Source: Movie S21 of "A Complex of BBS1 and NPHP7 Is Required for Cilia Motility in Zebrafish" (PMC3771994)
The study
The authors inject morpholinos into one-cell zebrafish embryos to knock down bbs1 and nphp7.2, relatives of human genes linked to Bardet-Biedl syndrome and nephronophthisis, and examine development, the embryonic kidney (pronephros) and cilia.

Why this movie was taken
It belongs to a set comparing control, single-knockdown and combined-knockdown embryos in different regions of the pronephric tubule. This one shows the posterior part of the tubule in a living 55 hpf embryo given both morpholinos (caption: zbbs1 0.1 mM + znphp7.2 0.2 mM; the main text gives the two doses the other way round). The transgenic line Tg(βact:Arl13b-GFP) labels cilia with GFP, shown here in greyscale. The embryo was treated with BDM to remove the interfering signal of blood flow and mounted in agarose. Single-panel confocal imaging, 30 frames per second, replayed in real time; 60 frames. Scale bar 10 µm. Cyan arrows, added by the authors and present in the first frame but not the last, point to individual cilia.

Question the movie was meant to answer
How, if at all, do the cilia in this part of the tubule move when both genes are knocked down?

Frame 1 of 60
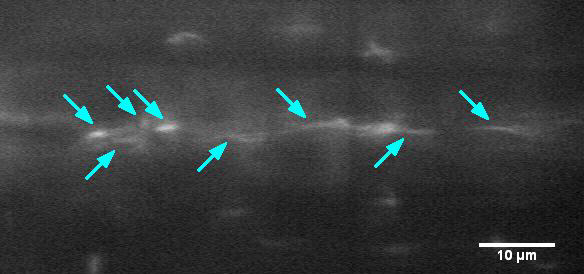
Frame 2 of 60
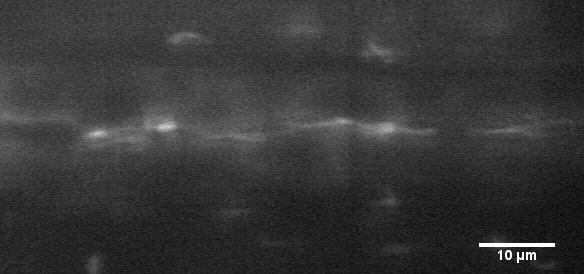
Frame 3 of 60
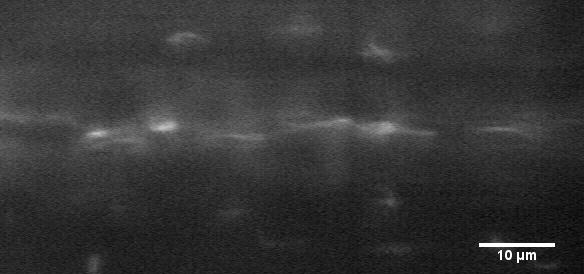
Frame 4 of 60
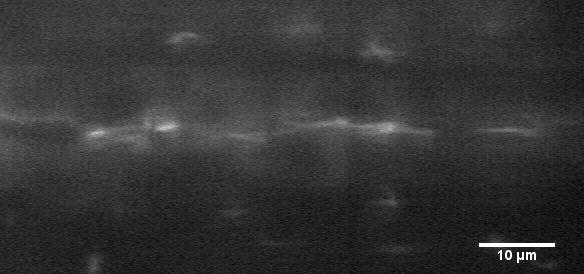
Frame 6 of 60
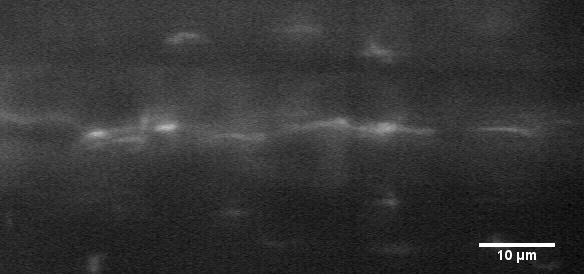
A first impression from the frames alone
One cilium alternates between two positions, with a fairly regular return but uneven dwell. Frames: an upright spur is present in about frames 4-7, 19-24, 32-39, 46-49 and 58-59. Between these visits the spur is lost and the segment's left end usually reaches outward. Onsets are about 15, 13, 13 and 12-13 frames apart, but stays last from two to eight frames. The series has an early exception: a spur is already present in frame 1, gone by 3 and back in 4, so 13 frames is not a strict period. Inference: this could be a true pause-and-flick near 2.2 Hz, which would be an odd waveform for a motile cilium. It could also be a fast beat sampled near the frame rate. A third option is a beat near 16 Hz whose two half-strokes look alike in this plane, because its doubled rate would also alias to about 2 Hz. That last option would bring this shaft close to one possible rate of the other cilia without needing a slow defective cilium.

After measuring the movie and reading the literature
Slow ciliary switching may be a camera-rate illusion
In one double-knockdown zebrafish kidney tubule, a ciliary segment really does switch between two positions about 2.2 times a second on screen, but similar slow rhythms appear in control and single-knockdown movies described as normal or active, so at 30 frames per second this cannot be read as a stop-and-flick defect and may be a fast beat sampled too slowly.

The test that would settle the cause, a second or faster frame rate, cannot be run on these files. What follows separates what is seen from what is inferred.

Seen: this double-knockdown tubule is mostly quiet, with six active clusters. In one of them, a spur at the left of the second bright segment comes and goes. The first reader was right. Its brightness is close to a square wave, about 95 grey levels with the spur and 83 without, against noise of about 1. As the spur goes, the area nearer the bright bar brightens (r = -0.90). Onsets are 14.9, 13.1, 13.6 and 12.6 frames apart, about 2.2 Hz, and visits last 2.4 to 8 frames. The image does not drift and static structures lack the rhythm.

Two qualifications: the feature passes through intermediate positions, sliding about 1 micrometre, and the bright bar wobbles independently, with separate author arrows. One cilium is plausible, not shown.

Untested: why it looks slow. The movies are line-scanned at 30 frames per second, so a beat near 28 or 32 Hz would appear frozen and near 2 Hz. Slow apparent rhythms occur in all three movies opened that are captioned normal or active (3 of 3). The full flat-topped form is clear in only one of them, a single nphp7.2 knockdown at 3 Hz, where the cilium sweeps smoothly through a large bend. The two controls match only in part, and neither other combined morphant shows it (0 of 2). So slow switching is not special to the double knockdown, but this does not prove aliasing.

The look-alike half-stroke option is largely ruled out: the required faster component averages 1.4 against 13.4, below noise, although the same test finds such components in a control and elsewhere here. Simulation does not choose between the rest. A strobed beat fits if cycles vary by no more than about 3%; a real slow beat fits even at 8-12%. I put undersampling at about 50%, a real slow beat at about 35%, and two cilia at about 10%.

The source paper gives no pronephric rate or waveform in the passages and figures examined. That 30 frames per second misjudges ciliary rate is known (PMC9178357), and slow, erratic zebrafish cilia are known in daw1 mutants (PMC9270974). The movie cannot support a pause-and-flick waveform.

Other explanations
1. Truly slow beat near 2.2 Hz with dwells, about 35% (untested). For: ordinary irregularity fits (8-12% cycle variation keeps 89-99% of runs in range); the embryo is described as a cystic double morphant; movement is small and few blocks are active (20-27 in S21 and S22, against 160-314 in S2, S14 and S19), although S20, also a combined morphant, has 216. Against: S19's similar trace; intermediate positions. Not excluded. 
2. Beat near 13.9 or 16.1 Hz with look-alike half-strokes, about 3%. In the strongest slow pixels the slow amplitude is 13.4 and the folded fundamental 1.4, below the noise 99th percentile of 2.2. The highest single pixel in the larger box is 3.2, slightly above it. The same test finds 5.3 in S2's slow pixels and 9.5 on the far-right shaft here. Odd-even alternation within plateaus is at most 0.5 grey level. Largely rejected. 
3. Spur and reach are two cilia entering the plane in turn, about 10%. For: separate arrows, independent bar wobble. Against: r = -0.90 and a sliding feature. No volume data to test it. 
4. Drift, repeated frames, focus or compression, about 2%: static neighbours lack the rhythm.

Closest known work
Nearest: PMC9178357 (opened): mouse airway and ependymal cilia downsampled to 30 frames/s; rate is underestimated for fast cilia. Same: 30 frames/s is inadequate. Differs: tissue, and the passages read describe no two-position illusion. 
PMC9270974 (opened): zebrafish daw1 mutants at 250 frames/s; central-canal control cilia 17.1 +/- 5.8 Hz, the few motile mutant cilia slow (7.4 +/- 2.7 Hz) and erratic; pronephric cilia slower at 25 hpf. Same: slow irregular zebrafish cilia are known. Differs: gene, rate, no two-position dwell in the passages read. 
PMC3771994 (source, opened): same movie, no kinetics. 
PMC10582032 (opened): Clic5 and zebrafish kidney cilia; keyword reading found no beat rate. 
PMC3555744 (abstract opening only): outer-arm dynein mutant expressed in pronephros. 
No pronephric beat frequency was found in 10 searches. What is left as new is only the unproven possibility of a real two-position cilium in a double morphant.

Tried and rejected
Image drift, repeated frames and bleaching as causes. Odd-even alternation and a map of the folded fundamental for the look-alike half-stroke option: at or near noise. Direction of spur movement within visits: slopes 0.14, 0.11, -0.21, 0.58 and 1.6 px/frame, inconsistent, not used. Row-to-row lag: zero frames everywhere. Phase jitter: 0.077 cycles here, 0.027-0.12 elsewhere, does not separate this shaft. Scan skew within a frame was considered but the spur spans too few rows (inference).

